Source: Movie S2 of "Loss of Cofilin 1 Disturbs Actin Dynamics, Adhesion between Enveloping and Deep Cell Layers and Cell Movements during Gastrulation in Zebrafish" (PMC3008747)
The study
The authors use antisense morpholinos to knock down cofilin 1 (cfl1), an actin-depolymerizing and -severing factor, in zebrafish embryos and examine cell movements during gastrulation.

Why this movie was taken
It follows the deep cell layer (DEL) and the overlying single-cell-thick enveloping layer (EVL) live in an embryo injected with the cfl1 translation-blocking morpholino tMO1; a standard-morpholino embryo is the control, in a separate movie. Membrane-bound GFP (GFP-GAP43 mRNA, green) outlines the cells. Single confocal view; by the matching figure legend, the EVL is to the right, yolk toward the left, animal pole at the top, vegetal pole at the bottom. The text calls the region dorsolateral, the methods ventral leading edge. Filmed at about 7.5 to 8.5 h after fertilization for 10 min (printed clock 0 to 10 min); the caption says 15 s intervals, but the methods and about 61 distinct frames fit 10 s. Scale bar 25 µm.

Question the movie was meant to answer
How do the deep cells and the enveloping layer behave relative to each other when cfl1 is knocked down, in contact, shape and movement?

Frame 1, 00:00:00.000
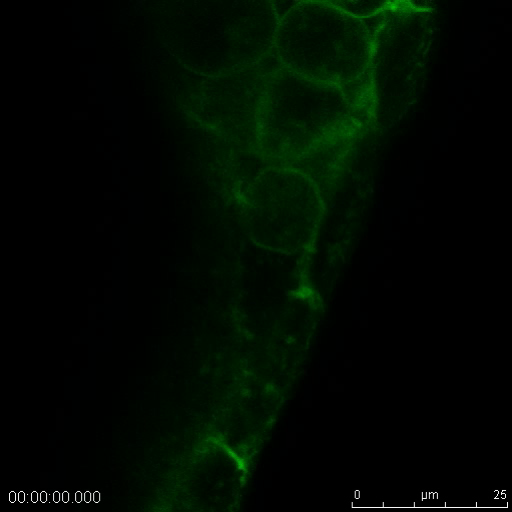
During epiboly, the zebrafish blastoderm spreads over the yolk toward the vegetal pole in two layers. The EVL is a thin epithelium that in normal embryos is anchored at its margin to the yolk syncytial layer, whose actomyosin helps tow it vegetally. The deep cells beneath are loosely packed and motile, and they depend on adhesion, protrusions and intercalation to keep up. Cofilin 1 severs and depolymerizes actin filaments, so its loss should slow cortical actin turnover. The experiment asks how that alters deep-cell shape, contact with the EVL, and movement.

GFP-GAP43 reports membrane, not actin or adhesion molecules. In this knockdown embryo, several deep cells are smoothly rounded. The most vegetal clearly outlined one is about 13 µm across, while those toward the animal pole press together along shared borders. The EVL flanks them as a thin sheet. A membrane strand links the vegetal side of that leading deep cell to a bright spot against the EVL, possibly a cell-cell junction, so some contact probably remains. Beyond it, about 30 µm of tissue shows no clear deep-cell outline before another bright border, probably a further EVL junction or the EVL margin. The deep cells end well short of the EVL here, but they also trail its margin in wild-type embryos (83% versus 89% yolk coverage late in gastrulation; PMC2700972), so the gap alone is not a defect.

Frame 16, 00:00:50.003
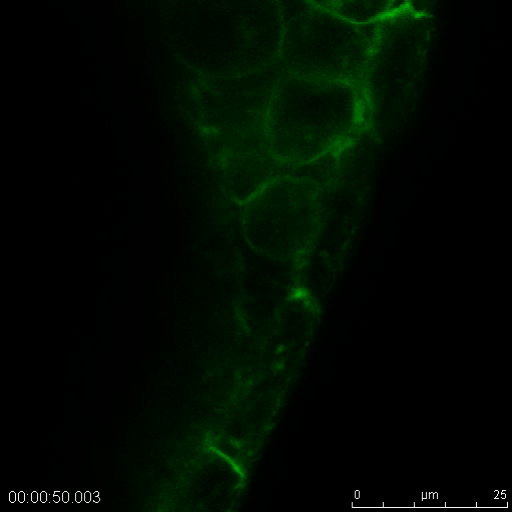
The deep cells keep remodelling their surfaces without clearly gaining on the EVL, so this knockdown has not frozen their cortex. The leading deep cell stays round and moves about 1 µm vegetally, but the EVL-side border far ahead of it moves by a similar amount, leaving the gap nearly unchanged. That could be epiboly carrying both layers or slight embryo drift; the bright spot between them barely moves.

The next deep cell toward the animal pole changes most: its angular vegetal side, first blurred and oblique, becomes a smooth, bulging outline, while membrane signal thickens where it meets the EVL. Cortical tension rounding up the cell is a plausible cause, though a shift in the optical section would also sharpen edges. On the yolk side of the leading cell, a small rounded membrane profile appears at about 10–20 s and is gone by 30 s, perhaps a bleb or a neighbour's process. The strand toward the bright spot fades but persists, so contact has not clearly broken.

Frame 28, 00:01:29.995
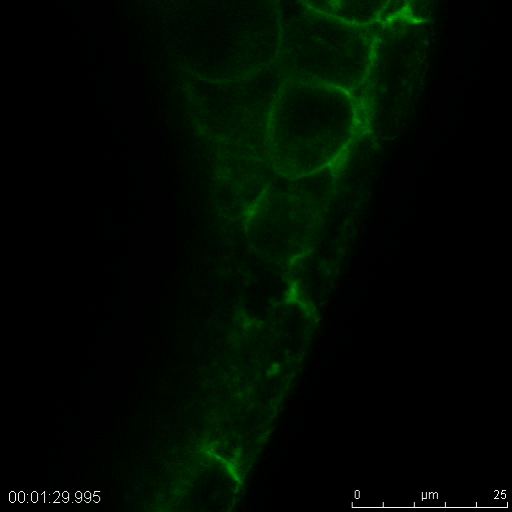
The deep cells are still remodelling and shifting against each other, but this is not turning into an advance on the EVL. The second deep cell rounds further: its vegetal edge moves about 2 µm toward the leading cell while its animal side barely shifts, and its outline becomes smooth and sharp. Cortical tension could drive this, though movement through the optical section could also contribute. It keeps broad membrane contact with the EVL, narrowing to a point at its vegetal corner, so rounding has not detached it.

The leading cell's outline fades, probably because it is tilting or slipping out of the section. On its yolk-facing animal side, fine spiky membrane projections appear from about 60 s, then gather into one thick strand by 90 s. These may be filopodia or retraction fibres of this cell or its neighbour, so protrusive activity seems to persist in the knockdown. Vegetally, the link to the bright spot thickens at about 80 s, then looks partly interrupted, so that contact is changing, not clearly lost.

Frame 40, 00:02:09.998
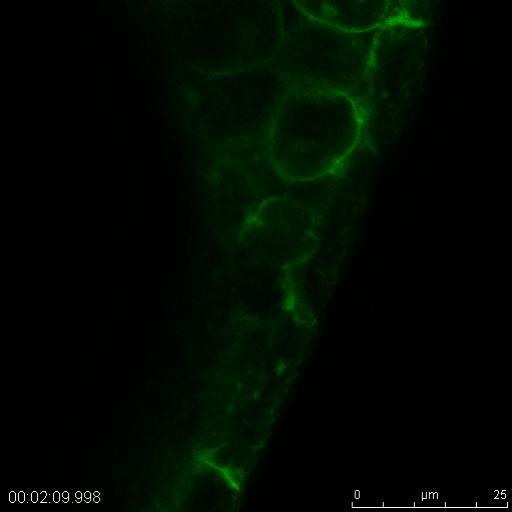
The second deep cell keeps rounding, and its membrane against the EVL is being reshaped. The wedge at its vegetal corner shrinks steadily to a small bright point and the thick EVL-side band thins, while the cell's animal edge rounds and shifts about 1.5 µm vegetally. Cortical tension winning over adhesion would explain this. The cell still touches the EVL side, but the broad contact noted earlier now looks narrower, unless the focal plane has shifted.

The leading cell does not detach either. Its vegetal link to the bright spot, interrupted at 90 s, is continuous again by about 2 min and looks drawn out as the spot moves roughly 1 µm vegetally, so the earlier break was probably temporary or out of plane. A rounded neighbour comes into the section on its yolk side from about 1 min 40 s, first as a small rim 5–6 µm across. The bright strand lies between the two and then merges with an arc over the leading cell's animal side, so it probably marks a contact between these deep cells rather than a free protrusion. The distant EVL-side border also advances about 1 µm; leading cell and EVL are moving at a similar pace.

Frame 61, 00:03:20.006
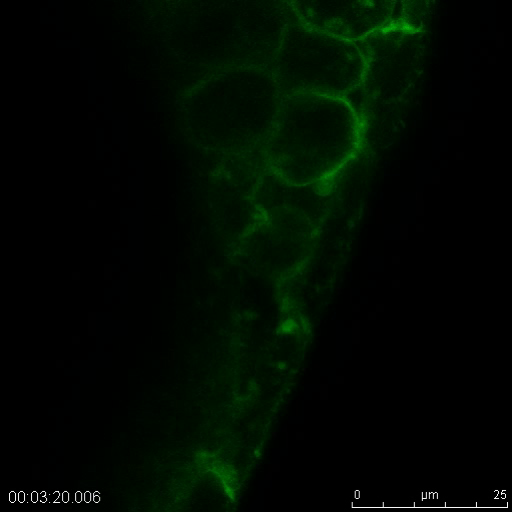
The second deep cell puts out a small rounded protrusion toward the leading cell while holding on to the EVL. The bright point at its vegetal corner swells by 2 min 30 s into a knob about 3 µm across, which persists to 3 min 20 s. This is probably a bleb, pushed out by cortical pressure where membrane attachment is weak, although an attached fragment or a neighbour's process could look similar. The cell body hardly advances, so the protrusion is not yet producing migration. Its EVL-side membrane is thick and flattened again, so the contact narrowing suggested earlier was not progressive.

The leading cell shifts about 1–2 µm vegetally, still linked to the bright spot, whose membrane gathers further vegetally. The distant border also bows forward, leaving the gap largely open. On the leading cell's yolk side, the rounded neighbour persists and enlarges: its vegetal rim is clear from 2 min 30 s, sharpest at 3 min, and fainter but still traceable at 3 min 20 s. The arc between the two cells condenses into a ruffled cluster on their shared border, so their contact is being remodelled while both stay in place.

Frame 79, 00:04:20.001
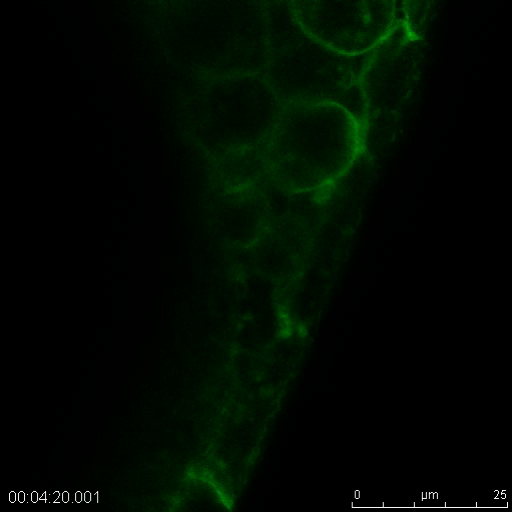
The second deep cell is partly peeling away from the EVL while keeping a compact attachment. From 3 min 30 s its broad EVL-side band condenses into a thick patch at its flank, finely spiked toward the EVL, and by 4 min 20 s a cleft separates cell and EVL on the patch's animal side. Cortical tension pulling against adhesion could do this, so contact narrowing has resumed after all. The cell's animal edge shifts 1–1.5 µm vegetally, and the topmost deep cell's vegetal edge moves about 2 µm as it smooths. The distant border also advances 1–2 µm, so neither clearly gains on it.

The knob persists but becomes irregular. Nearly two minutes is long for a simple bleb, which makes an attached fragment or process more plausible. The leading cell keeps its distance to the bright EVL spot until about 4 min, then fades, probably leaving the section. Its rounded yolk-side neighbour, now 8–9 µm across, is outlined more fully from 3 min 50 s, and its vegetal edge lies about 5 µm short of the leading cell's. It is becoming the most vegetal deep cell that this section still shows.

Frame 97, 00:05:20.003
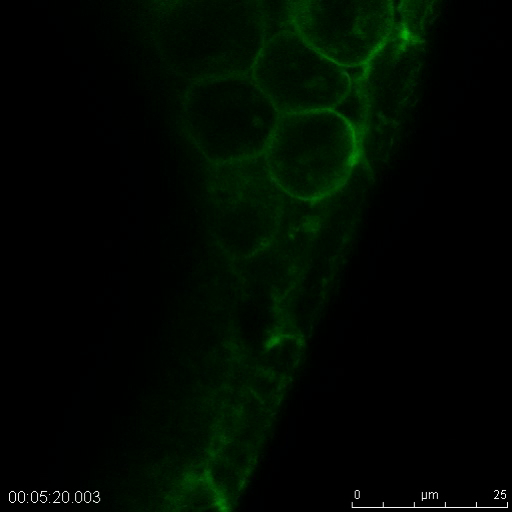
The deep cells hold tightly to one another while the front of the layer, as this section shows it, passes to another cell. The original leading cell is no longer outlined by about 4 min 30 s. Its yolk-side neighbour, whose rounded vegetal edge is traced again by 5 min 20 s, is now foremost but about 13 µm short of the bright EVL spot, against 7–9 µm for the old leader. That step is a change of cell in the plane, not a retreat. By 5 min the second cell and its animal- and yolk-side neighbours meet along straight borders and three-way corners, so cohesion has evidently survived the knockdown; many outlines sharpen together, partly a focal shift.

On the EVL side, the animal-side neighbour ends in a smooth, free curve by 5 min 20 s, leaving a pocket between deep cells and EVL; cortical tension outweighing EVL adhesion is a plausible cause. The knob separates from the second cell in this plane: it narrows at its base by 4 min 30 s, stands clear by 5 min, and looks fragmented at 5 min 20 s, which favours a shed fragment or another cell's process over a retracting bleb. The second cell moves about 1–1.5 µm vegetally, while the bright spot, now an arc, moves 2–3 µm and the distant border changes little.

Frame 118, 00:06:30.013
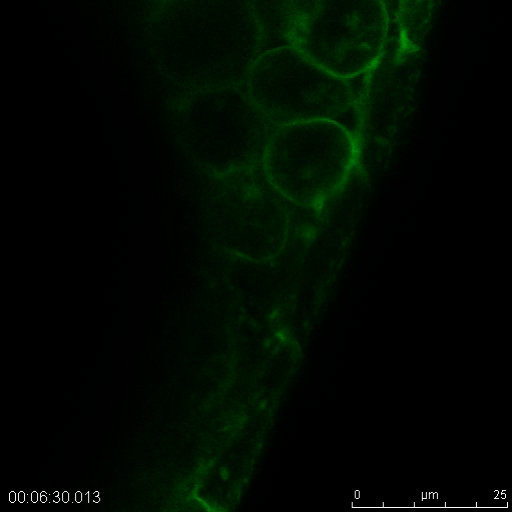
The second deep cell rounds up and starts a new bulge while still anchored to the EVL by its spiky patch, which spreads along its flank around 5 min 50 s and is compact again by 6 min 20 s. The small point left on its vegetal edge swells by 6 min 20 s into a knob about 2 µm across, beside the earlier knob's remnant. A recurrent weak spot in its cortex could explain this, and it makes a cell-derived fragment more plausible for the first knob.

The topmost cell's vegetal edge pushes about 2 µm vegetally against the animal-side neighbour between it and the second cell. That neighbour's free end nears the EVL again, leaving a small triangular pocket, so its separation was not progressive. The straight corners around the second cell soften, suggesting looser packing, although yolk-side outlines also blur.

The bright arc breaks into spots, so the contact there is hard to follow. EVL landmarks disagree here: the distant border moves roughly 3 µm as it reshapes, the EVL spot beside the topmost cell only about 1 µm, and the bright arc hardly at all. The foremost deep cell's vegetal edge moves less than 1 µm, so this interval gives no clear lag or gain.

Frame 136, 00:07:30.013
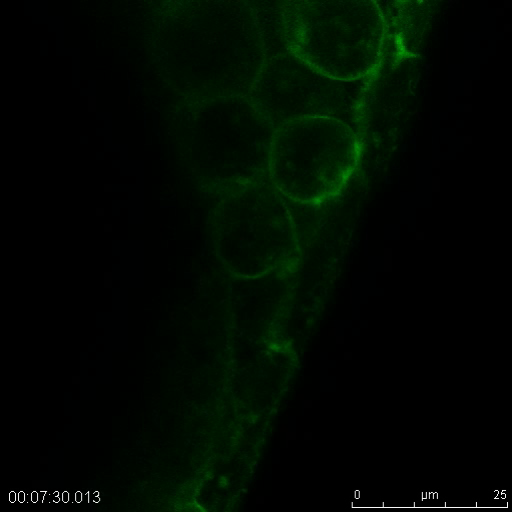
The most vegetal clearly outlined deep cell now moves while the second cell, held at its EVL patch, stays put. The leading outline broadens toward the EVL by 7 min, then completes into a rounded cell whose vegetal edge lies about 2–3 µm further on. The bright arc and distant border move about 1–2 µm, so this cell briefly keeps pace or gains slightly, although part of the change may be its return to focus. The gap remains. The first knob's remnant slides about 6 µm along this cell's flank, mostly by 7 min, and settles at its vegetal corner, so it may now be this cell's own process or an attached fragment.

The second cell's newer knob broadens, then shrinks to a point from 7 min 10 s. Bright puncta gather inside the membrane nearby, consistent with bleb retraction or membrane uptake.

Faint membranes now run along both sides of the gap to the arc. They may be the EVL's basal surface and the yolk syncytial layer's membrane bordering a cell-free space, as in the control embryo, where a dark space between EVL and yolk surface lies ahead of the deep cells; a thin, elongated cell in between is also possible.

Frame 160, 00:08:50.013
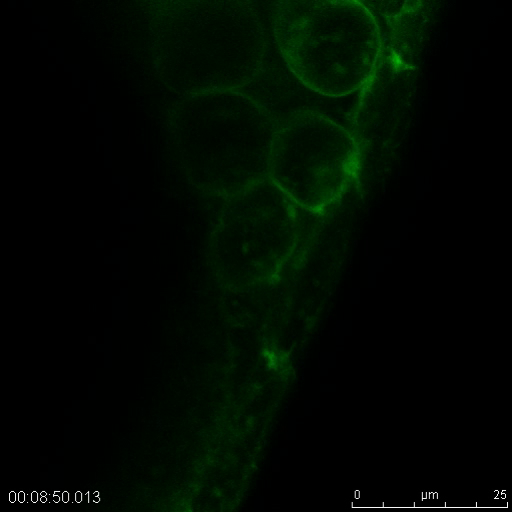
The second deep cell stays coupled to the EVL and is drawn out of its round shape, while the neighbour on its animal side is squeezed thin. From about 7 min 50 s its flank membrane condenses into a compact patch, with fine spikes trailing vegetally along the EVL by 8 min 10 s. The patch ends about 2 µm further vegetally, close to the shift of the EVL bright spots, so the EVL may be towing the cell through it, though drift or the condensation itself could contribute. By 8 min 30 s the cell's animal edge is peaked, and it ends 1–2 µm longer along the animal–vegetal axis.

The topmost deep cell meanwhile advances about 3 µm. The neighbour caught between the two cells thins from about 7.5 to under 5 µm and has no clear outline of its own on the EVL side. Crowding could be pushing it out of the section, as in intercalation, though its fate is not visible.

The leading cell's outline fades from about 8 min 10 s, then its EVL-side membrane curls and regathers into a strand at its vegetal corner, suggesting surface remodelling during partial loss of focus. Its vegetal edge advances about 1 µm, against about 2 µm for the bright EVL spot ahead of it, so it falls slightly behind here. The distant border leaves the view by about 8 min 30 s.

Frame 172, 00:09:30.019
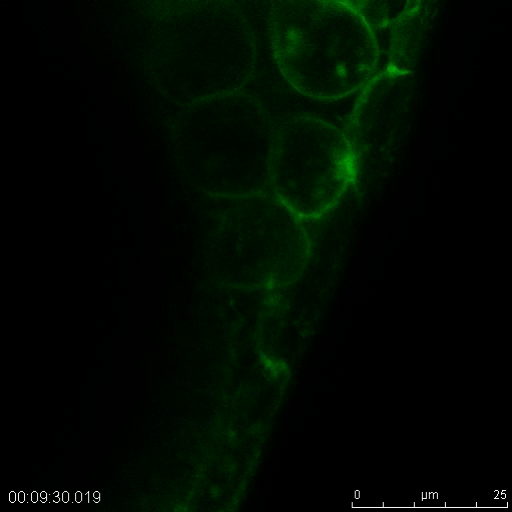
The leading deep cell pushes out a rounded bulge toward the EVL without advancing vegetally. Its crumpled EVL-side membrane draws up to the second cell's vegetal corner by 9 min 10 s, swells just below that corner at 9 min 20 s, and is a smooth curve about 2.5 µm further out by 9 min 30 s. Such quick smoothing suggests pressure expanding a slack or weakly attached surface, as in blebbing, though a focal shift could sharpen the outline too. Its vegetal edge stays put, while a curved strand again links its vegetal corner to the bright spot, which moves about 1–1.5 µm onward.

The second cell's EVL patch brightens and spikes inward but hardly moves, while the EVL bright spots shift 1–2 µm, weakening my towing idea. The cell's peaked animal edge rounds off. Above it, the strand beside the topmost cell now runs into an EVL bright spot, so it is probably EVL basal membrane.

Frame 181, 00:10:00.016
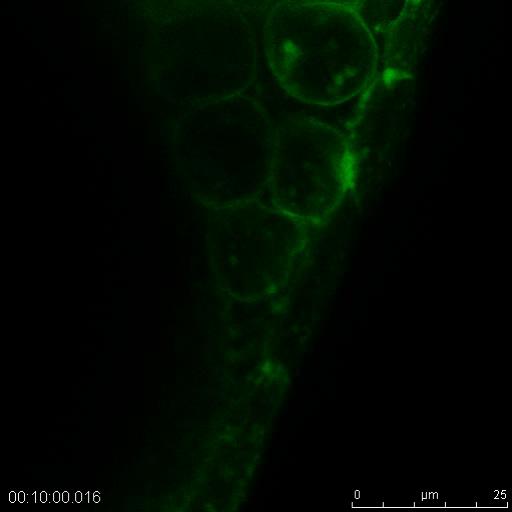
The leading deep cell pulls its new bulge back in and turns it into a crumpled edge, which strengthens the bleb reading. Its EVL-side membrane withdraws about 2 µm by 9 min 50 s, then kinks and thickens near the second cell's vegetal corner by 10 min. In other cells, actomyosin reassembling under a bleb contracts and wrinkles it this way, so this knockdown cell probably still contracts its cortex. Its vegetal edge rounds out about 2 µm further on, although its yolk-side outline sharpens too, so part of this is a focal change. The strand to the bright spot fades into dots, leaving that contact uncertain.

The second cell stays anchored at its nearly stationary EVL patch, while the EVL basal membrane above becomes beaded. A small gap opens where it meets its yolk-side and leading neighbours, loosening that corner without separating the cells. The movie thus ends with deep cells that are coherent, active and locally attached to the EVL, but still behind it; only the control can show how much is due to cofilin loss.

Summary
In epiboly, the EVL is normally pulled vegetally as a cohesive sheet, while deep cells beneath it rely on adhesion, cortical tension and actin turnover to follow. Here EVL landmarks moved about 11–13 µm vegetally in 10 min with nearly constant spacing (the distant one left the view by 8 min 30 s), as expected of a coherent sheet. The second deep cell rounded up by 2 min 10 s, reduced its broad EVL contact to a compact patch by 5 min 20 s, and kept a compact patch for most of the rest of the movie. From 2 min 10 s its vegetal edge moved 6–7 µm, against 9–11 µm for EVL spots. The foremost deep-cell edge belonged to two cells: the first faded at about 4 min 20 s, and its yolk-side neighbour, in view from about 1 min 40 s, replaced it. Surfaces stayed active, with transient bulges and a bleb-like one at 9 min 30 s that crumpled by 10 min. Deep cells stayed cohesive, though corners loosened.

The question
Partly answered. Deep cells stay locally attached to the EVL but mostly as rounded cells with narrow contacts and open pockets (5 min 20 s, 10 min). The space from the foremost deep-cell edge to the bright EVL spot is about 7 µm at the start and 11 µm at the end, but the change of leading cell accounts for this. The first leader kept its distance to that junction for 4 min; the second began about 13 µm behind and ended about 11 µm behind. The second deep cell does fall behind the EVL, while the topmost deep cell does not, so there is no uniform lag and deep-cell movement is not abolished.

In the control movie deep cells also end far behind the most vegetal EVL junction in view, and over the first 5 min the foremost EVL-side deep cell advances only two-thirds to three-quarters as far as that junction. Trailing is therefore not specific to the knockdown, and wild-type deep cells normally trail the EVL margin (PMC2700972). What looks different is packing: control deep cells form a broad, many-celled mass with polygonal outlines and bright shared borders, while here a narrow file of rounder cells lies under the EVL. One embryo each, no scale bar on the control and possibly different planes mean this is suggestive. Whether cofilin loss weakens contact needs more embryos and rescue.

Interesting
The topmost deep cell advances about 14 µm, at least matching the EVL. The space occupied by the neighbour between it and the second cell narrows from about 9 µm at 5 min 20 s to under 5 µm at 8 min 50 s and 3.5 µm at 10 min, where the neighbour is no longer resolved. Crowding may squeeze it out of plane, a form of intercalation. Confident of the approach, unsure of its fate; 3D tracking would test it.

The second cell's EVL patch follows the EVL for most of its way, about 6.5 µm against about 8 µm from 3 min 40 s. That suggests an attachment that is dragged along but slips or renews, which would matter because deep-cell spreading partly depends on adhesion to the EVL (PMC13139408). Low to moderate confidence, because membrane label does not identify adhesion. Imaging E-cadherin and F-actin, with laser cutting of the patch, would test this.

Control cells share several features seen here: bright internal clusters, probably endosomes or Golgi, and a rounded membrane profile at the foremost cell at the end. These are therefore not by themselves signs of cofilin loss. The control's foremost deep cell also sends fine straight threads to the EVL, where this embryo shows thicker strands and patches. Whether EVL contacts shift from threads to patches when actin turnover slows is a guess; counting both in several embryos would test it.

